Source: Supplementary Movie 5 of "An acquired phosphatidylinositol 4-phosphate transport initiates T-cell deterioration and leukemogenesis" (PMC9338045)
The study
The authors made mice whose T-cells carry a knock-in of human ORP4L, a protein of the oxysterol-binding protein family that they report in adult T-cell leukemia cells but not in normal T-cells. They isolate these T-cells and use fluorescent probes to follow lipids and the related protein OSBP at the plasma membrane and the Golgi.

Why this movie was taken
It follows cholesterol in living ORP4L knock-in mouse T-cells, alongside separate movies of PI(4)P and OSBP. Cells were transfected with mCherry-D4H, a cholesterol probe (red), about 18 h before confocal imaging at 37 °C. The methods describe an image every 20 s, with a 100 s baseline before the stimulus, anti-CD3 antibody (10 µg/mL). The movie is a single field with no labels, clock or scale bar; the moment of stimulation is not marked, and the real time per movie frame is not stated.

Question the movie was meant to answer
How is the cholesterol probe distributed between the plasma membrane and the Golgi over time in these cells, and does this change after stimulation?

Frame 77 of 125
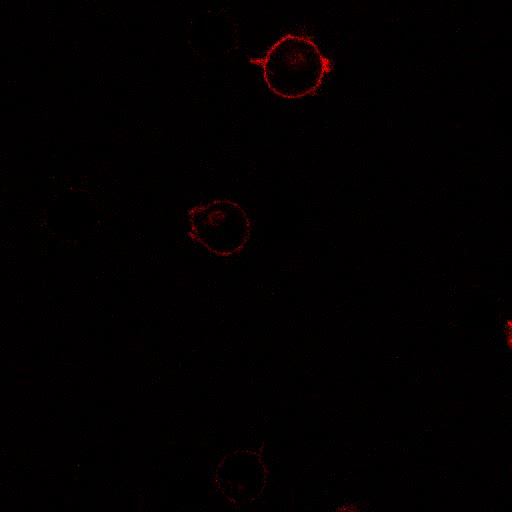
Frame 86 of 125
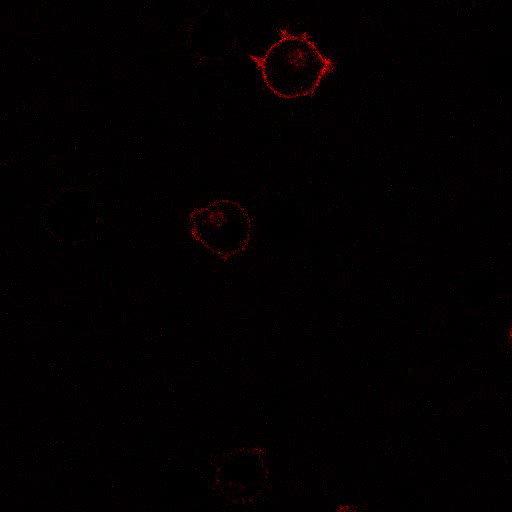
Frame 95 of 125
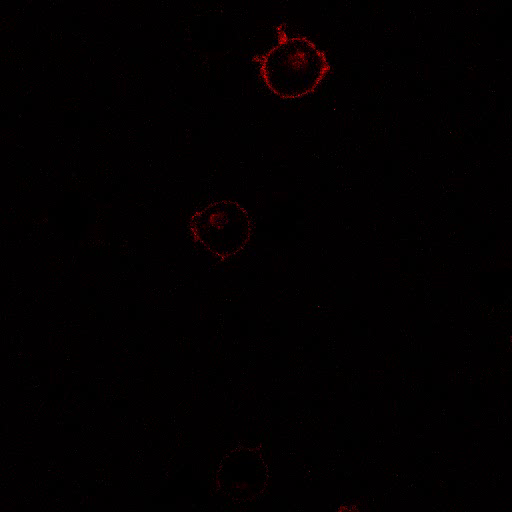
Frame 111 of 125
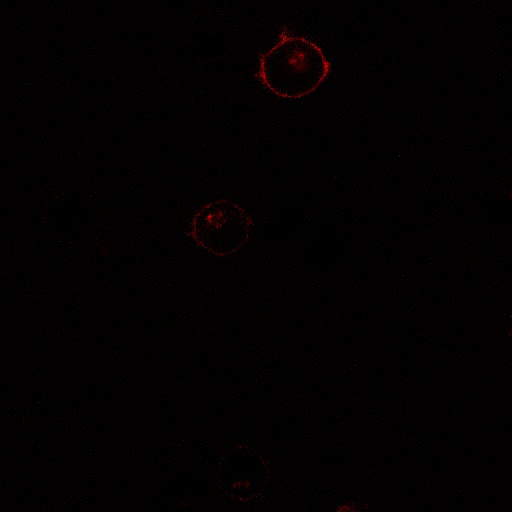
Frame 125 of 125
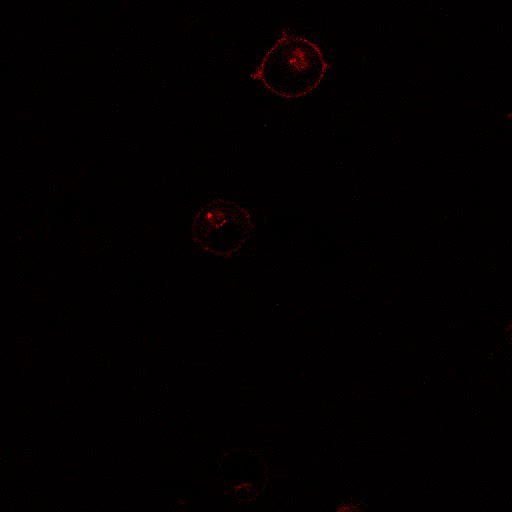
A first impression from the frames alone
Late, near-synchronous shift of the cholesterol probe from rim to internal cluster in three separate cells. Seen: after a long period of roughly stable distribution, the rims fall while the clusters brighten in all three cells with a clear internal pool. My notes place the cluster onsets near frames 79, 85 and 94. By frame 125 the cluster rivals or exceeds the rim in every one of them. Uniform bleaching cannot brighten a cluster. Inference: the cells do not touch, so a shared time course suggests a common trigger, such as a slow response to anti-CD3, later addition of the stimulus than described, a medium change, or accumulated light dose. If the baseline was 100 s and frames are 20 s apart, the lag exceeds 20 min, much slower than early T-cell receptor signalling. That would suggest a downstream trafficking change rather than a direct lipid response.

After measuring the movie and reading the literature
Cholesterol probe moves inward late, as already published
In three of three T-cells with a visible internal spot, the cholesterol marker fades at the cell edge while the spot gains relative to it late in the movie, which is the result the authors already plot, probably about five rather than twenty minutes after stimulation.

T-cells were stimulated through CD3 while a cholesterol probe was followed at the cell edge and at an internal cluster. The first reader saw a late, nearly simultaneous move from edge to cluster and suspected a delayed common trigger. No control, z-stack or Golgi marker exists in these movies, so the cause and the organelle cannot be tested here.

The shift is real as a ratio in 3 of 3 cells with a visible pool. Cluster over rim rises from 0.71 to 1.84, 1.25 to 2.27 and 0.89 to 3.35. Fixed-region onsets are frames 89, 86 and 87, but other measures range from 71 to 93, so the order of cells is not meaningful. Outline radius is stable.

Absolute brightening is weaker. Bright pixels rise from frames 70-79 to the end in 3 of 3, but exceed frames 10-69 in only 2 of 3; the central cell ends at 0.74. Much of the gain is recovery after early dimming. Rims also fall early and fall again before the cluster rises, so the distribution was not preceded by a steady signal. Rims fall in both faint cells without a clear pool, rim fluctuations are shared between cells, and rim loss exceeds cluster gain 5 to 14 times. Bleaching, focus or spread out of plane must contribute, and transfer of the same molecules is not shown.

The paper already reports the shift. It cites this movie for cholesterol that 'decreased in the PM but increased in the Golgi', and Fig. 3c plots both curves for ten cells, including the early Golgi dip. Loss or inhibition of OSBP, or loss of ORP4L, largely prevents the membrane fall, which makes light dose or drift unlikely as main cause; the Golgi signal in those conditions is not plotted there. Figs 1 and 2 and Supplementary Figs 1 and 2 add no D4H imaging.

The lag of over 20 min is probably wrong. If the 125 frames span the 10.4 min of Fig. 3c, a frame is about 5 s and the lag about 5 min. This is inference: Methods state 20 s, and Movie 2 has 300 frames for a plot of about 10 min. The OSBP movie agrees in timing, with rim loss after two thirds of the clip in 2 of 2 cells.

The nearest other work shows D4H redistribution in HeLa cells at steady state. What is left as new is only per-cell timing in one field. The finding is the published result, probably with a mistaken clock.

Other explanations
1. Bleaching plus focal drift alone: 15%. For: rims fall in 5 of 5 cells, including 2 without a visible pool; detrended rims correlate; the lower rim broadens; rim loss far exceeds cluster gain; central bright pixels end below frames 10-69. Against: clusters rise after frames 70-79 in 3 of 3, outlines keep their radius, the top rim stays sharp, and published knockdown and OSW-1 traces keep the membrane signal. Probably adds to the rim fall.
2. Golgi moving into the section: 5%. For: clusters change shape and the central one fluctuates. Against: three cells in one window, and the published mean of 10 cells. A z-stack would decide; none exists here.
3. Endocytosed membrane, or a recycling-endosome or lysosome pool rather than Golgi: 8%. For: no marker here; D4H puncta in HeLa cells lacking INPP5A partly overlap lysosomes. Against: OSBP requirement of the membrane fall, which could be indirect.
4. Medium change or light dose as trigger: 2%. No control movie; the published knockdown traces speak against it.

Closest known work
PMC9338045 (source, opened): same probe, cells, movie and direction of change, plotted for 10 cells. Left as new: only per-cell onset times, from three cells.
PMC8113574 (opened in part): HeLa cells lacking INPP5A (raised IP3 and calcium) have less surface cholesterol and more internal D4H-mCherry puncta. Same: signalling-linked, OSBP-dependent redistribution. Differs: calcium releases OSBP from the Golgi, pool partly lysosomal, steady state, no T-cells.
PMC10514280 (opened in part): EGFP-D4H accumulates around the Golgi in QKO HeLa cells (GRAMD1s and ORP9 lost). Same: D4H pool at the Golgi set by lipid transfer proteins. Differs: steady-state knockout, membrane signal raised.

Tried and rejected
Lag above 20 min: rejected as unlikely, because Fig. 3c plots about 10.4 min; not excluded, since Methods say 20 s. Repeated frames and saturation: not found. Bleaching alone: unlikely, as clusters rise from frames 70-79 in 3 of 3, although central bright pixels do not exceed frames 10-69. Synchrony of fine fluctuations: detrended cluster correlations 0.54, 0.11, -0.12, so only the slow trend is shared. Using faint-cell rims as a bleaching reference: unusable, they reach background. Late inside signal in the two faint cells: one or two grey levels, near compression and background, not counted. Matching Fig. 3b cells to the movie by eye to fix the clock: no secure match.

